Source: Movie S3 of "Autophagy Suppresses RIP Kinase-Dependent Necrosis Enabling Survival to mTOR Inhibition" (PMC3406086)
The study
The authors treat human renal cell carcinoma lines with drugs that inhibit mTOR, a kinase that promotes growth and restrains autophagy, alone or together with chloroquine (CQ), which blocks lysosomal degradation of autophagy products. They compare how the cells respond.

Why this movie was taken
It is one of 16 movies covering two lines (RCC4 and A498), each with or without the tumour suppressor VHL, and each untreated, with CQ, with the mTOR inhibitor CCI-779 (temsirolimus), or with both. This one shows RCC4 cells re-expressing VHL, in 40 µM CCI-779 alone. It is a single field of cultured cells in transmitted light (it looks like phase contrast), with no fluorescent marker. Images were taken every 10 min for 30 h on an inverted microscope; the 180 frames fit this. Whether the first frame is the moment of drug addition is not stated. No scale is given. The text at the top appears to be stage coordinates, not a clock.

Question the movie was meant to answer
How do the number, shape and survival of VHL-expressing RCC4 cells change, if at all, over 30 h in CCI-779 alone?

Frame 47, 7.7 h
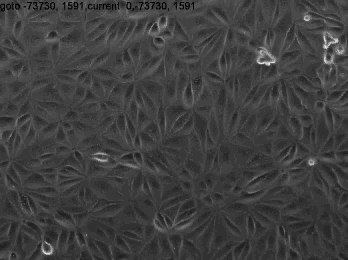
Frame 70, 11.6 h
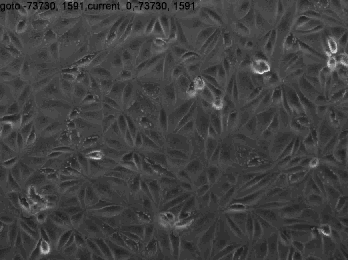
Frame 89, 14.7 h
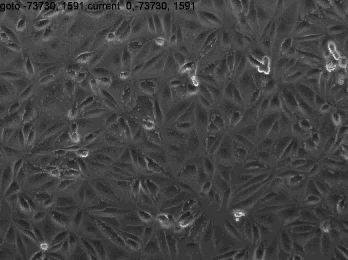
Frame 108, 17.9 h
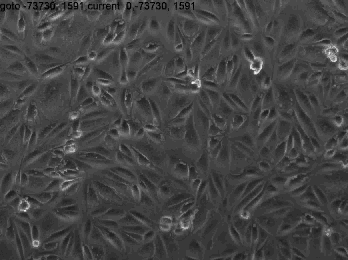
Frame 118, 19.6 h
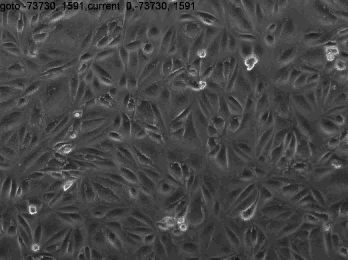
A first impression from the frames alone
Rounded and refractile bodies tend to sit at fan hubs. A small bright sphere appears at the focus of the right-hand fan by about 6.7 h and stays near it for hours. A small rounded cell also sits at the focus of another fan nearer the upper right at about 5-8.5 h, and late lumpy bodies gather around the re-formed hubs. In other epithelia, orientation defects concentrate compressive stress and predict extrusion and death. If that holds here, where cells die would be set by tissue mechanics as well as by the drug. The causal order is open: a contracting or dying cell could pull its neighbours into a fan.

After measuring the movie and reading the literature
Rounded cells rarely arise at fan centres
One striking rounded cell does sit near the centre of a fan of kidney cancer cells, but only 4 of 71 newly appearing rounded bodies arose that close to a fan centre, no more than chance, and the striking cell appears to flatten again rather than die.

What cannot be tested comes first: the movie has no marker of death or force, so the idea that mechanics chooses where cells die has no direct test here. What can be tested is whether rounded bodies arise at fan centres. They do not, beyond chance.

These kidney cancer cells form a layer of spindle-shaped cells whose tips meet in fans. The main example is real. A bright sphere sits close to the centre of the right-hand fan from about frame 44 to 62. The fan was there at frame 1 and weakens slightly while the sphere sits in it. The sphere then becomes a ring, an elongated flat cell, and merges into the layer by about frame 90, so it does not look like a death. The second example is a dark cell beside a focus, not a refractile one. A lumpy body does stay about 9 px from the upper hub from frame 60 to the end.

I scored how radially the texture points at each pixel, with bright bodies masked. The method placed 23 of 24 planted spheres within 6 px of a hub. Of 71 newly appearing bodies, 4 arose that close, with 6.8 expected; the median distance was 14.0 px against 14.2. Strong hubs gained one new body in 198 samples, with 3.1 expected. There are about 70 hubs per frame, so any point is near one and examples are easy to find.

In three other movies, untreated, chloroquine, and VHL-lacking cells in this drug, bodies were also no commoner within 6 px of hubs than chance. Fans are plain in the first untreated and chloroquine frames.

Some measurements lean the other way. Long-lived bodies here were slightly nearer hubs than chance (12.4 against 14.2 px, n=26) and 18 of 26 ended closer; re-tracking gave 13.6 against 14.1 and 16 of 29. In the chloroquine movie long-lived bodies lay at 12.3 px against 16.2, though 0 of 26 were within 8 px. A wider-ring score was slightly raised in this and the untreated movie. These effects are small, inconsistent and uncorrected for many tests; masking may contribute. They do not put bodies at fan centres.

The paper shows this movie as one still in Fig. S1B and, in what I read and viewed, says nothing of fans. Published links between orientation defects and extrusion or apoptosis concern half-integer defects and measured extrusion or death. The observation is best read as a vivid coincidence in a crowded field.

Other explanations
1) Fan mechanics set where cells round or die (about 4%). For: one fan precedes its sphere (1 example); early events lean closer (n=19, P=0.085); published defect-extrusion links. Against: 4 of 71 new bodies at hubs, 6.8 expected; 1 at strong hubs in 198 samples, 3.1 expected.
2) Rounded bodies, wherever they arise, drift towards or last longer near hubs (about 5%). For: 18 of 26 closer later, median 12.4 vs 14.2 px. Against: 16 of 29 vs 14.0 expected on re-tracking; 10 of 26 in S2 and 25 of 60 in S7. Masking a body may itself shift nearby hubs: with matched masks at shifted sites the median is 13.2 px in S3, 14.0 in S1, 13.9 in S2.
3) A weak, broad preference for converging regions, not tied to the drug (about 5%). For: wide-ring scores in S3 and S1. Against: varies with tracking, absent in S2 and S7.
4) Rounded cells pull neighbours into fans (about 3%). For: wide-ring score slightly raised after appearance. Against: paired before-after change nil; the right-hand fan weakens while the body sits there.
Side question, not an alternative: the right-hand sphere could be a stalled mitosis; no daughters were seen, so this is only inferred.

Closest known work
Nearest: PMC10112887 (passages opened), simulations in which extrusion lies closer to half-integer nematic defects than Poisson-random points; it cites Saw et al. 2017 for the experiment. Same: event-to-defect distance against random positions. Differs: half-integer defects and true extrusion there; radial fans, rounding and no excess here.
PMC12247727 (passages opened): glioma cultures with a caspase-3 reporter, apoptosis about 30% higher at -1/2 defects and about 33% lower at +1/2 heads. Differs: death was measured, and the sign depends on defect type.
PMC2722669 (passages opened): VHL affects renal carcinoma cell shape; no fans in the passages read.
Saw et al. 2017 was not found by search and not read.
Left as new: nothing positive; only a null result for radial fans in these movies.

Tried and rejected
Nulls used: uniform random points, moved body masks with hubs re-detected, joint shifts of all events (keeps clustering), and rigid shifts of whole tracks. The early/late split and long-lived test that failed to finish in a check were run in a check and repeated with other tracking in a check. A strictest hub threshold (0.45) left some frames with no hub and was dropped. A check gave no output and was rerun as a check. Cannot be run: death reporter, traction or stress, half-integer defect charge at this resolution with confidence. Limits: the body threshold also catches bright spindle edges, debris and clumps; late events cluster; 348 x 260 px; one field per condition.

